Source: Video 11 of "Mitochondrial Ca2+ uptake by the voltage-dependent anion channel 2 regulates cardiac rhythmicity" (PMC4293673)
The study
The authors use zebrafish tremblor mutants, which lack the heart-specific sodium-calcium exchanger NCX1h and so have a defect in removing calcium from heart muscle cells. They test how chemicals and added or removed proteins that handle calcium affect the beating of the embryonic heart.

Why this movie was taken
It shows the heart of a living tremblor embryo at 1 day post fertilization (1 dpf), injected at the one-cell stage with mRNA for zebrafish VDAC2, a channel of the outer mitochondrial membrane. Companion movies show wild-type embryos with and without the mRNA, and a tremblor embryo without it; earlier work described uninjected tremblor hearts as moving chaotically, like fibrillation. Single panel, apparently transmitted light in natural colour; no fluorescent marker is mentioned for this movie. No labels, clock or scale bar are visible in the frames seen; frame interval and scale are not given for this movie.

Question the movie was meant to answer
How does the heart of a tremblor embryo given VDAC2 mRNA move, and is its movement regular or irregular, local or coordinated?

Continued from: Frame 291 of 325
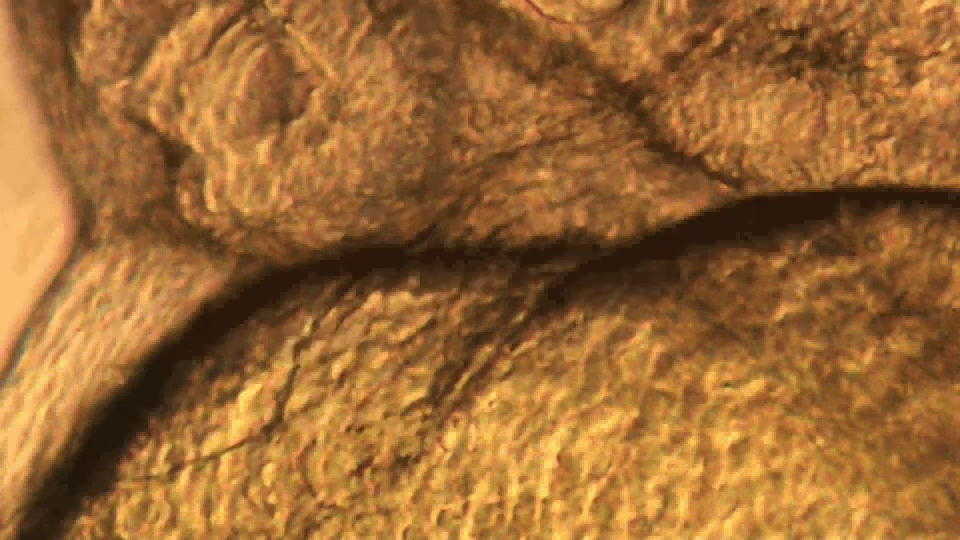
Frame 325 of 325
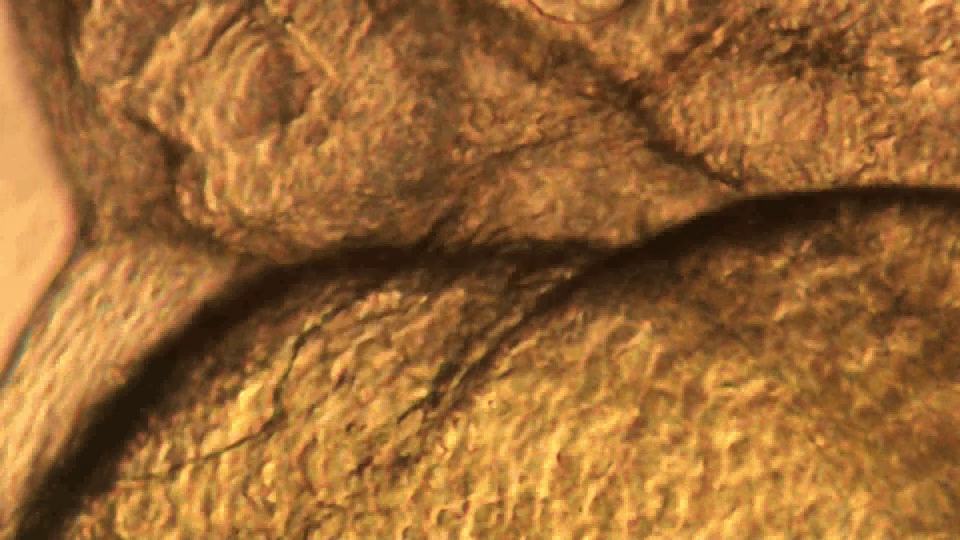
The heart ends the movie still beating in step. The swing in progress at frame 291 passes to the far wall by frame 293 and to the tissue beneath the head by 293 to 294, and the tube is narrowest near frames 295 to 297. It widens until about frame 308 and rests. The thirteenth contraction of the movie starts at the near wall at frame 313, about 23 frames after the last, reaches the tissue beneath the head at about 317, and narrows the tube most near frames 319 to 321. By frame 325 the walls are parting again.

Every contraction ran the same way, from the end of the tube over the yolk toward the head. That is what a working pacemaker and cell-to-cell conduction would produce. In the companion movie of an uninjected tremblor embryo, the heart makes only small, local wall movements with no repeating interval.

Cardiomyocytes here probably clear enough calcium between beats despite lacking NCX1h. VDAC2-aided mitochondrial uptake is a plausible reason, but neither calcium nor pumped blood is visible, and this is one embryo.

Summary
The heart of this embryo beats as a travelling contraction, thirteen times in a row. Each contraction starts at the near wall, at about frames 16, 42, 68, 94, 117, 144, 170, 194, 217, 241, 264, 289 and 313. None is missed and no extra one appears. In each beat the two walls move toward each other, narrowing the tube by roughly a fifth in about four frames, then part over about ten frames and rest.

The movement is sequential. It begins at the end of the tube over the front of the yolk, reaches the far wall about two frames later and the tissue beneath the head about four frames after the near wall, in all thirteen beats. At about this age the venous end lies toward the front of the embryo (PMC8354640) and contraction normally starts there (PMC3473062), so the wave probably runs from venous to arterial end, as in a healthy heart.

The embryo shifts bodily at frames 12 to 13 and again at frames 150 to 153. These are not beats, and the rhythm continues through them. NCX1h, one calcium exit route, is missing here; VDAC2-aided mitochondrial uptake could help cells reset between beats, but calcium is not visible.

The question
The movement is regular and coordinated along the visible tube. Beat intervals average about 25 frames, varying by one or two. The wild-type companion repeats about every 26 frames and the VDAC2-injected wild type about every 22, so the pace is similar if the frame rates match. Parts of the heart in both also move in a yolk-to-head order. The uninjected tremblor companion shows only small, local wall movements with no repeating interval.

That contrast supports rescue by VDAC2, but each movie shows one embryo. In a later study of the same mutant, about 45% of VDAC2-injected hearts beat rhythmically, against about 14% of uninjected ones (PMC8416314), so a single beating heart is not proof. Direction is read from wall motion, not from voltage or calcium. Effective pumping is not shown, and beats per minute cannot be given without a frame interval.

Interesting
1. The walls close quickly but part slowly in every beat. This could be ordinary relaxation and filling, or slow calcium removal without NCX1h. The asymmetry is clear; its cause is uncertain. Recording a calcium reporter together with wall motion in wild-type and injected tremblor hearts, with and without blocking mitochondrial uptake or SERCA, would separate these.

2. The beat interval shortens slightly, from about 26 frames over the first six intervals to about 24 over the last six, and the change falls near the body shift at frame 151. The pacemaker may be speeding up with warming by the lamp, drifting calcium handling, or the body movement itself. My confidence is low to moderate, given one embryo and few beats. Longer, timed recordings at controlled temperature would test it.

3. Tissue beneath the head makes a second, smaller movement a few frames before its main one, at about the time the next contraction starts over the yolk. Blood pushed ahead of the wave may be distending the arterial end, or that end may simply be finishing its relaxation. The movement is small and my confidence is low. Imaging blood cells or labelled endocardium together with voltage along the tube would tell filling from conduction.

